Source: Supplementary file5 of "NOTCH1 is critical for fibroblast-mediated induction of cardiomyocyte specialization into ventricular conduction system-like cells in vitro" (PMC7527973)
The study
The authors isolate ventricular cardiomyocytes and cardiac fibroblasts from one-day-old Wistar rats and grow them as cardiomyocyte-enriched cultures, as mixed or spatially delimited co-cultures, or as organoids. Some cultures receive medium conditioned by fibroblasts or by adipose-derived mesenchymal stem cells. They test whether fibroblasts influence the specialization of cardiomyocytes towards ventricular conduction system cells, and what NOTCH signalling does in it.

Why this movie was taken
The caption gives only the file name and the text never cites the movie, so its exact purpose is unsure. It is a single-panel, transmitted-light view that looks like phase contrast, of a crowded flat culture, most likely the primary ventricular cells. Which culture type or treatment is shown is not stated. No fluorescent marker is evident; the purple-brown tint is not described as a label. There is no printed clock, scale bar or text; frame interval, real duration and scale are unknown.

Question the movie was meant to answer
Not stated; probably, what do the living cells look like and do in this culture, and does their behaviour differ across the field?

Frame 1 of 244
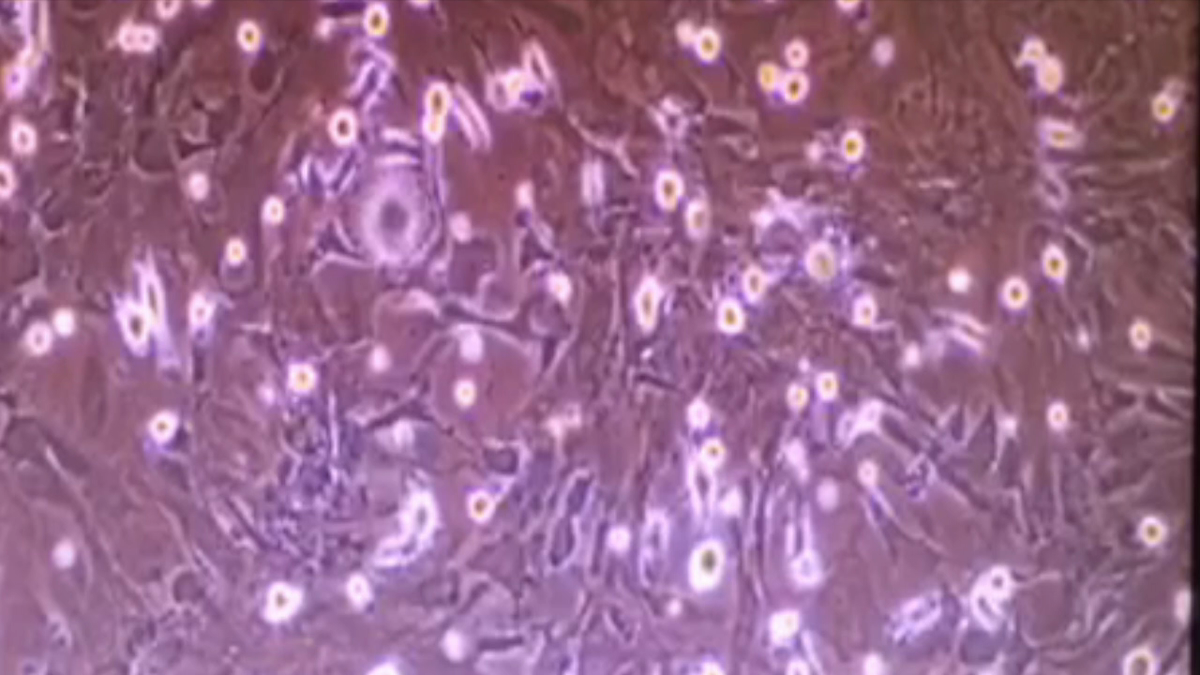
Heart cells from newborn rat ventricles have settled here into a crowded, nearly continuous layer, in which contractile cardiomyocytes probably lie among fibroblasts. Neonatal cardiomyocytes in culture are known to fire spontaneously: membrane depolarization lets calcium in, the sarcoplasmic reticulum releases more, and the myofibrils shorten. Gap junctions pass the depolarization to neighbours, so connected cells can beat together. Fibroblasts do not contract this way, but they lay down matrix, couple weakly to myocytes and send paracrine or NOTCH signals, which the study tests as cues pushing myocytes towards conduction-system identity.

At this moment most cells are attached and spread, their flat bodies drawn out into spindles and branching processes that touch neighbours, as expected of an established culture. Without a marker, shape alone cannot separate fibroblasts from myocytes. Thicker, strongly refractile elongated cells and clusters are candidate myocytes, because dense contractile material and a raised body bend light strongly. The many small, round, bright-edged cells sit loosely on the layer; they are probably dead or poorly attached cells left from isolation, though some could be dividing. A single frame cannot show beating, so the next ones should reveal which cells shorten, and whether they do so together.

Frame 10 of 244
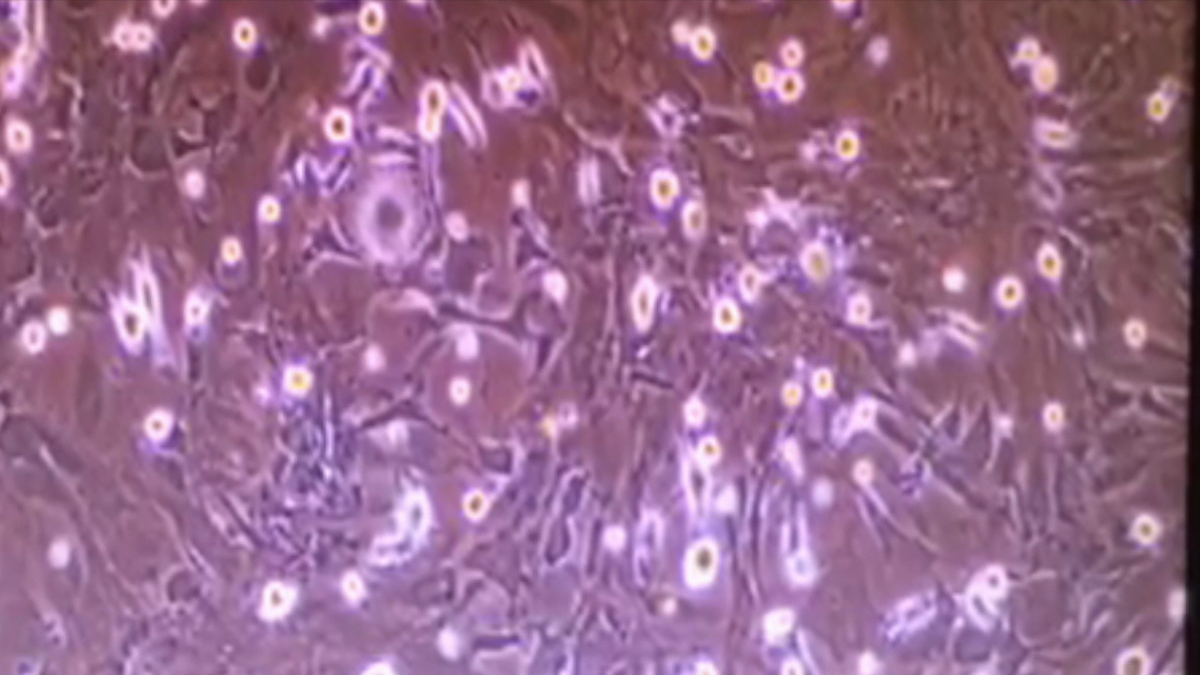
The culture beats here for the first time. The dense clump of narrow cells shortens between about frames 4 and 7 and pulls the round cell at its margin inward by roughly a sixth of that cell's diameter, while cells on the clump's opposite side move toward it. Cells on two sides closing on one point cannot be explained by movement of the view, which carries every cell the same way; it means the clump contains contractile cells, almost certainly cardiomyocytes. A depolarization has presumably let calcium in and released more from the sarcoplasmic reticulum, and calcium on troponin has let the myofibrils shorten.

A second group, in the layer around a cluster of refractile round cells well away from the clump, tightens at the same time to within about a frame, so one excitation probably reaches both. Both groups are still mostly shortened at frame 10.

The spindles, the fan of thin cells and many round cells elsewhere keep their spacing. They may be fibroblasts, or myocytes that pull too weakly to show.

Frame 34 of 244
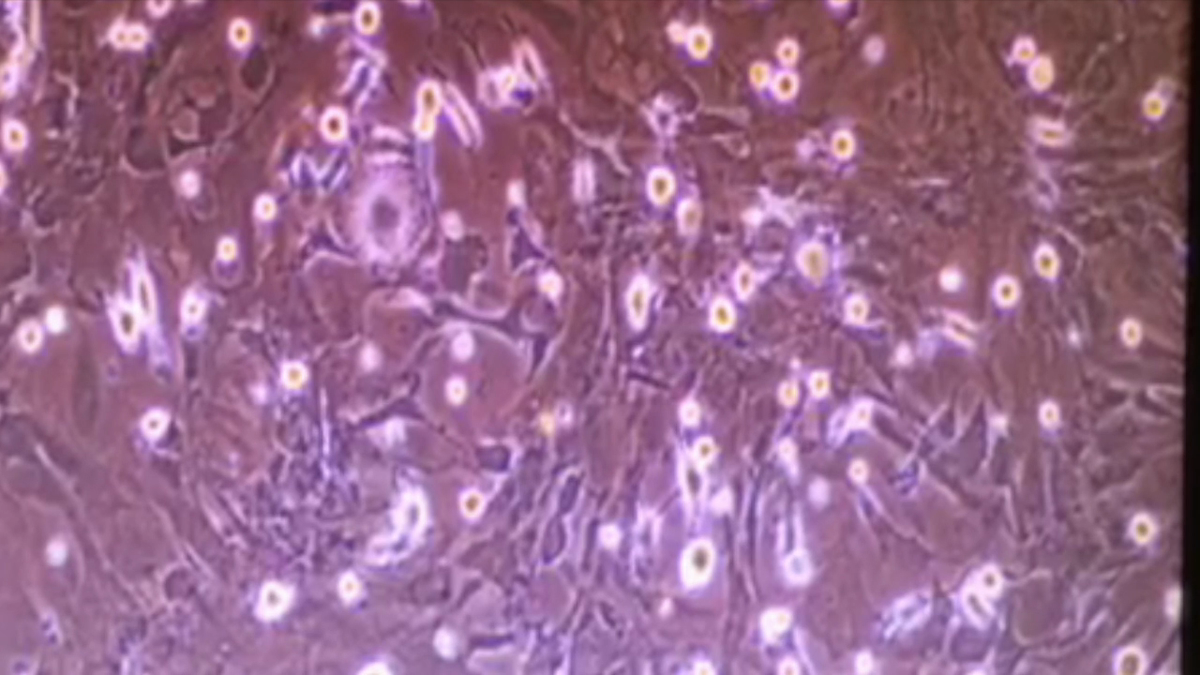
The culture relaxes and then beats a second time. The round cell at the clump's margin moves back out from about frame 11, as calcium is pumped back by SERCA and expelled by sodium-calcium exchange, and the clump lies slack by frame 15. It shortens again in one quick step at frames 20 to 21, holds until about 25, then lets the passenger cell slide outward and is slack again by 30 to 34.

A prompt, fairly complete return is what an elastic layer does when cross-bridges let go, and it argues against debris settling or a loose cell rocking at random. The second group tightens and slackens in the same frames. The two contractions start about 16 frames apart, about half a second at ordinary video speed.

Pulling is fast and release slower, as expected when calcium release is abrupt and its removal gradual. The fan of thin cells and the long spindle beneath it barely follow, so the shortening is strong only in patches of this layer.

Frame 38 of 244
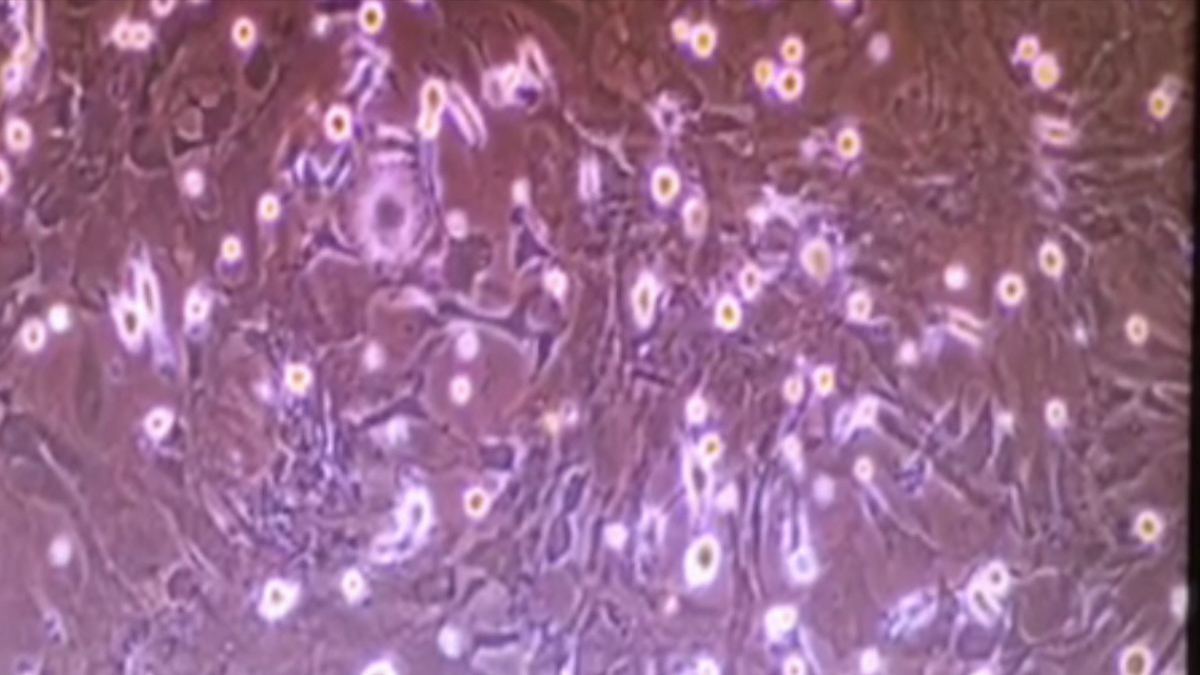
The third contraction begins. The round cell at the margin steps toward the dense clump of narrow cells at about frames 35 to 36 and stays drawn in at 38, and cells on the far side of the clump move toward it, so the clump itself is shortening rather than one passenger shifting. Calcium released from the sarcoplasmic reticulum has probably just reached the myofibrils, because nearly the whole pull is complete within two or three frames.

The second group, around the refractile round cells, starts in the same frame. This beat follows the previous one by about 15 frames, close to the first spacing, which is the beginning of a rhythm. Neonatal ventricular myocytes are known to beat spontaneously and synchronously in culture (PMC3440323).

The spindles and branching processes between and beyond the two groups shorten little or not at all.

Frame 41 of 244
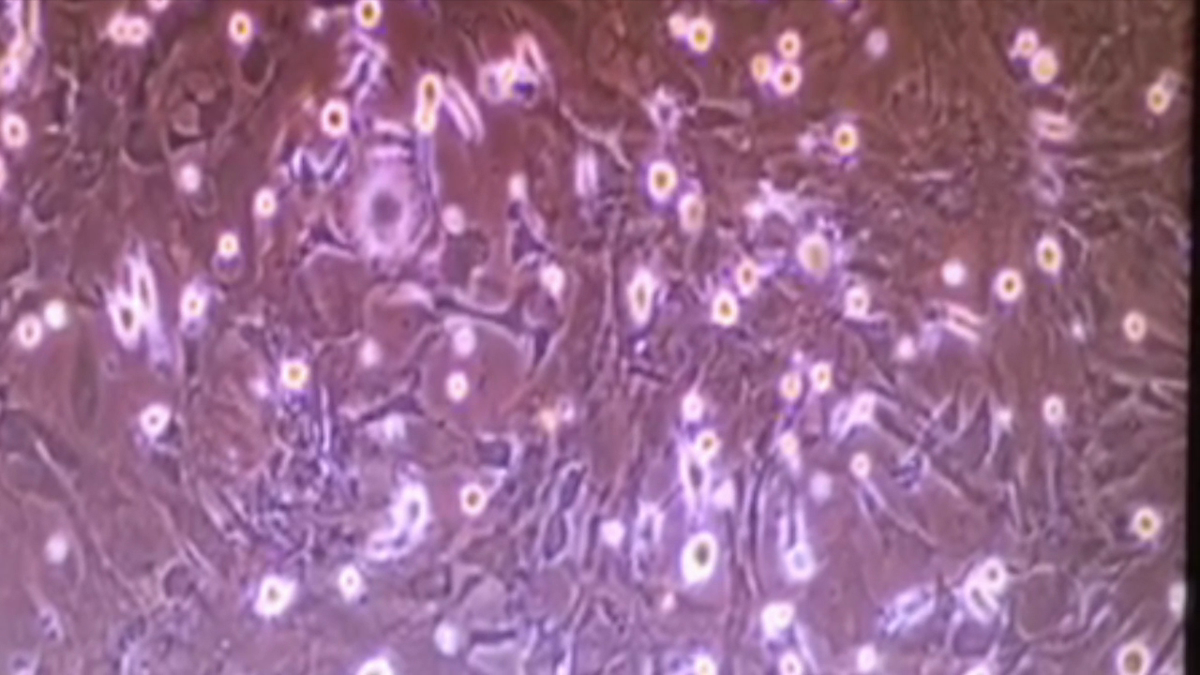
The clump and the second group are fully shortened and just starting to let go. The round cell at the clump's margin is at or near its inward limit at frames 39 and 40, and moves back slightly by 41. Three frames therefore catch the top of one beat: myofibrils are holding tension while calcium is still bound to troponin, and SERCA and sodium-calcium exchange are beginning to win.

The view also drifts here and carries every cell with it, but the spacing between the marginal cell and its distant neighbours still changes, so the relaxation is real. At ordinary video speed three frames last about a tenth of a second. The quiet fan of thin cells and long spindle show no comparable change in length.

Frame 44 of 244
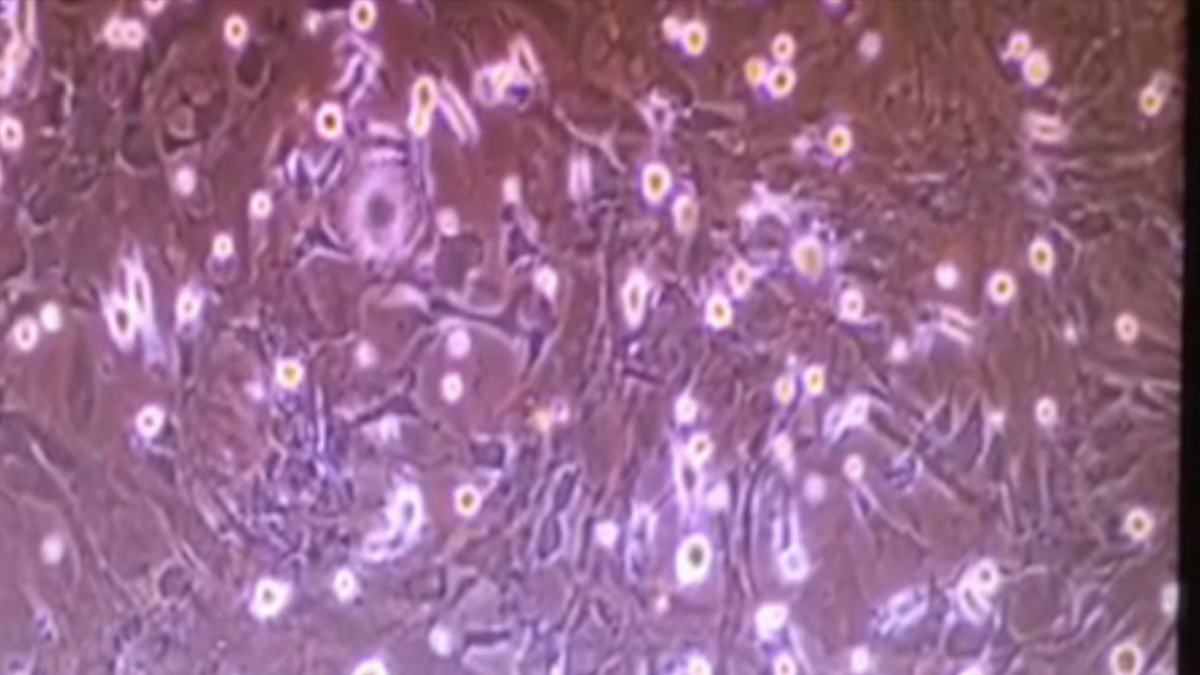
The culture relaxes from its third beat. The round cell beside the dense clump slides outward through these frames, regaining most of its resting distance by 44, and the second group loosens with it. Falling cytosolic calcium would free troponin, detach cross-bridges and let the stretched matrix and neighbours pull the myocytes back to length.

The whole view moves at the same time, slightly more on one side than the other, which hides much of this return by eye; the change in spacing between the marginal cell and distant round cells shows it. The spindles, forked processes and fan of thin cells keep their shapes and contacts, so the slackening, like the pull before it, is concentrated in the two active groups.

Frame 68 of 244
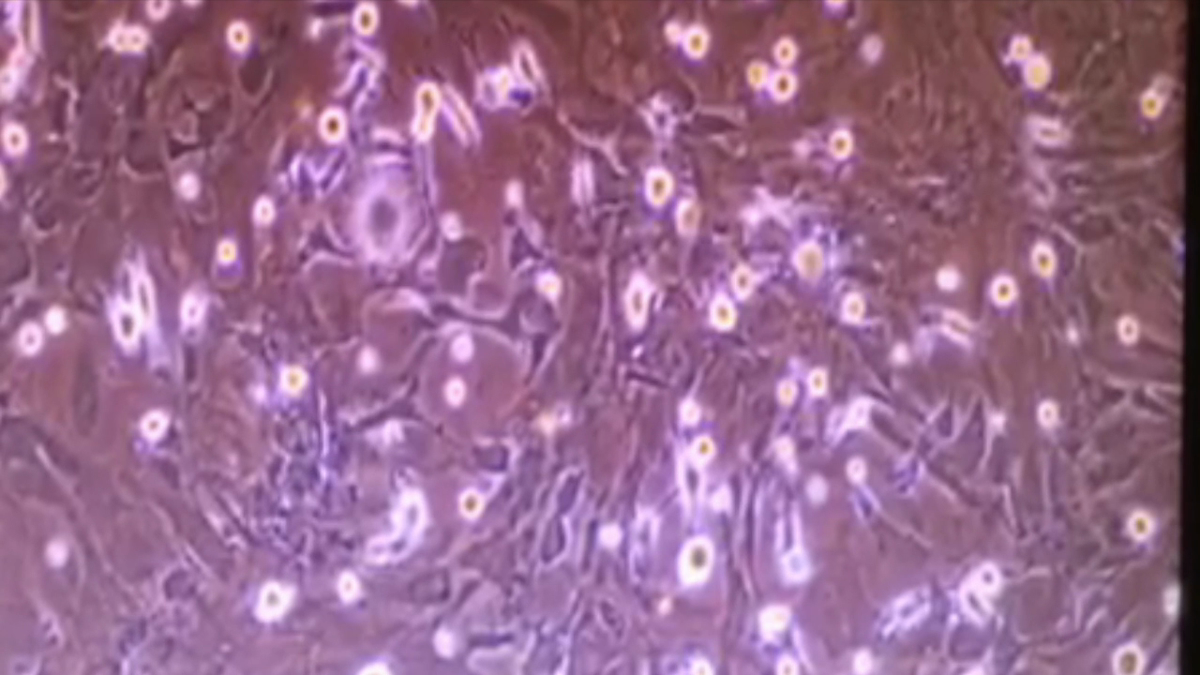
The culture completes a fourth beat and starts a fifth. The round cell at the clump's margin lies at its outer, resting position at frames 46 to 50, is pulled in at about 51 to 53, stays in until 57, and is out again by 61 to 67. At 68 it steps inward once more. Round cells outside the active groups follow only the movement of the view.

The spacing of about 16 frames continues, with a contraction held for roughly six frames and a longer rest. A regular cycle of this kind points to pacing: in neonatal ventricular myocytes, pacemaker currents and spontaneous calcium release are thought to bring the membrane to threshold, partly because the inward-rectifier current that steadies it is still weak. Which cell leads cannot be seen.

The second group contracts with the clump each time. The spindles and forked processes elsewhere keep their lengths, so excitation either does not reach them or finds little contractile machinery there.

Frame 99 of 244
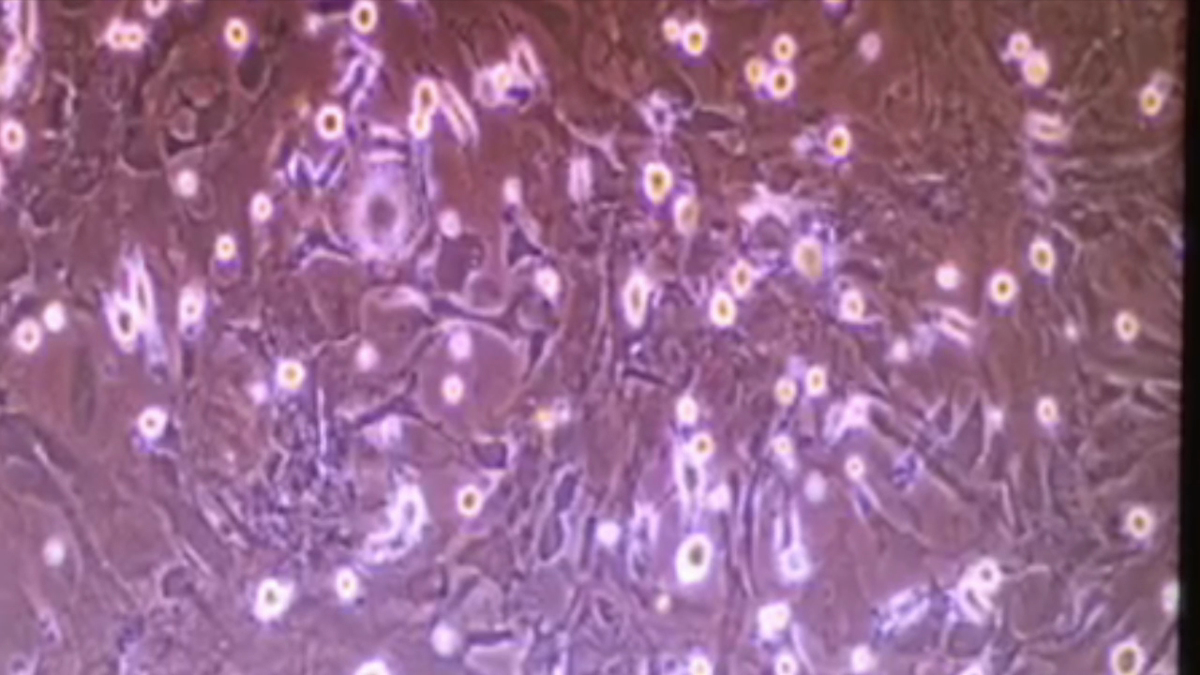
The culture beats steadily. The fifth contraction, just under way at the last note, holds until about frame 72 and has relaxed by 78; a sixth runs from about 83 to 90; and a seventh is just beginning to draw the marginal cell inward at 98 and 99. Each time, the clump's two sides approach each other by about 3% of their separation, then part again.

The second group pulls and releases with the clump to within a frame. Two separate patches firing independently would drift out of step over several beats, so they probably share excitation through the layer between them, by gap junctions between myocytes or through fibroblasts. In other work, fibroblast inserts up to 300 µm long passively carried activation between neonatal rat myocytes (PMC12909674).

The fan of thin cells and other spindles keep their lengths, angles and contacts. They do not contract visibly, but that would not prevent them from relaying current.

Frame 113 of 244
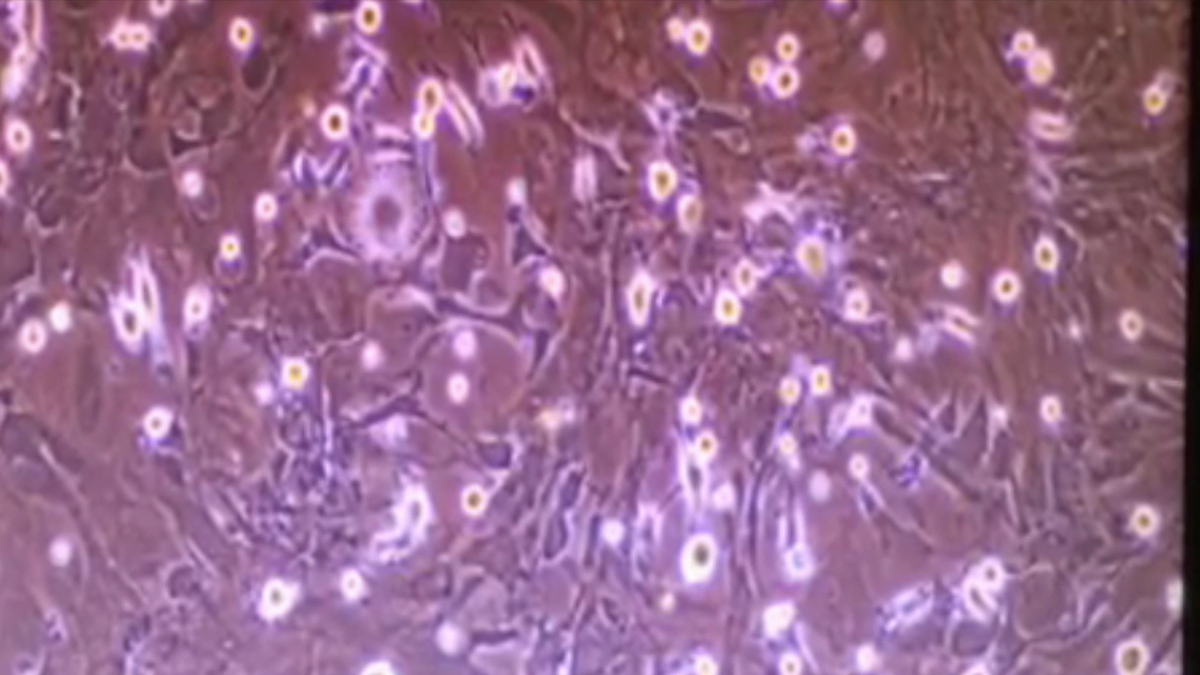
The culture goes through its seventh beat. The dense clump snaps short at about frames 100 to 101, draws its marginal round cell inward, holds until about 105 and is relaxed by 109 to 113. The second group does the same. The interval ends at rest, with calcium presumably low and cross-bridges mostly detached while the pacemaking cells depolarize toward the next beat.

The paired refractile elongated cells, which I named as candidate myocytes for their brightness, do not contract visibly with either group. Brightness alone is therefore poor evidence of myocyte identity: a partly detached or rounded-up spindle, including a fibroblast, looks bright too. The cells that do pull are the narrow, crowded, less conspicuous cells of the clump and the flat layer beneath the second group. Regular shortening is better evidence of a myocyte here than shape is.

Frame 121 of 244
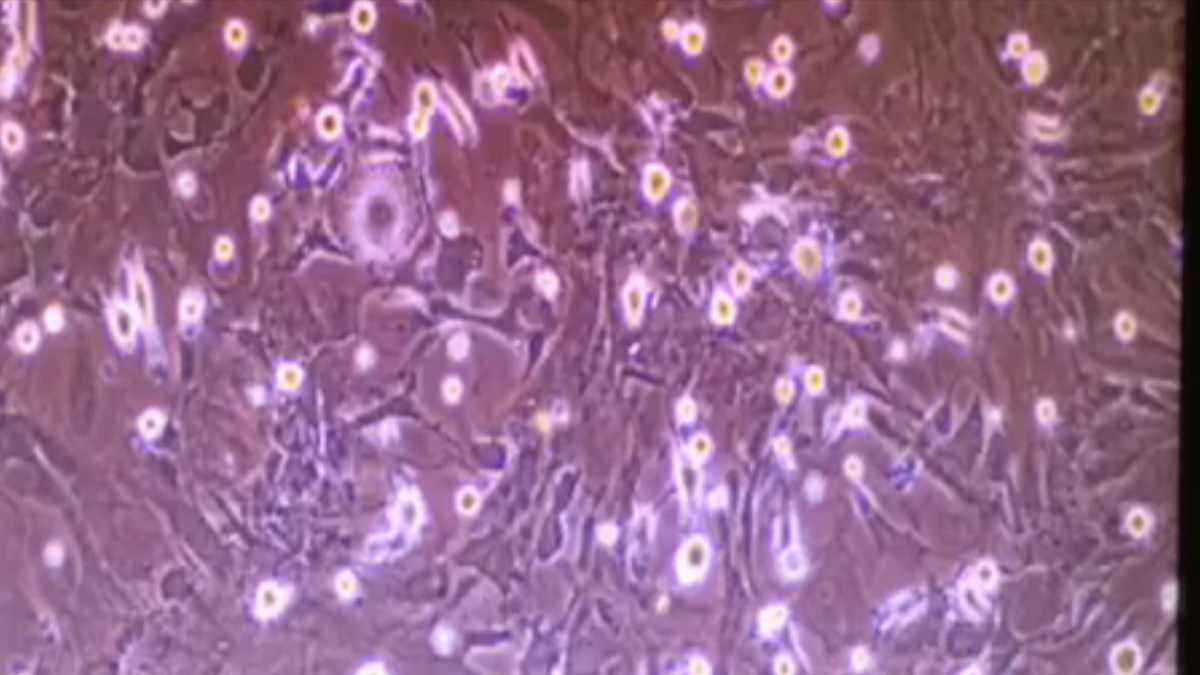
The eighth contraction runs its active phase here. After resting to about frame 114, the dense clump pulls its marginal round cell inward at about 115 to 116, holds it to 120, and has begun to let go at 121. Held for about five or six frames, the pull would last about 0.2 s at ordinary video speed, a plausible mechanical twitch for a neonatal myocyte whose calcium is cleared by SERCA and sodium-calcium exchange.

The cells on the clump's far side approach as the marginal cell does, so the shortening lies within the clump. The second group tightens at the same moment, showing that the beat is shared across the layer rather than confined to one spot.

The fan of thin cells and other spindles keep their lengths and contacts. They lie among beating patches without visibly shortening, as fibroblasts or weakly contracting myocytes would.

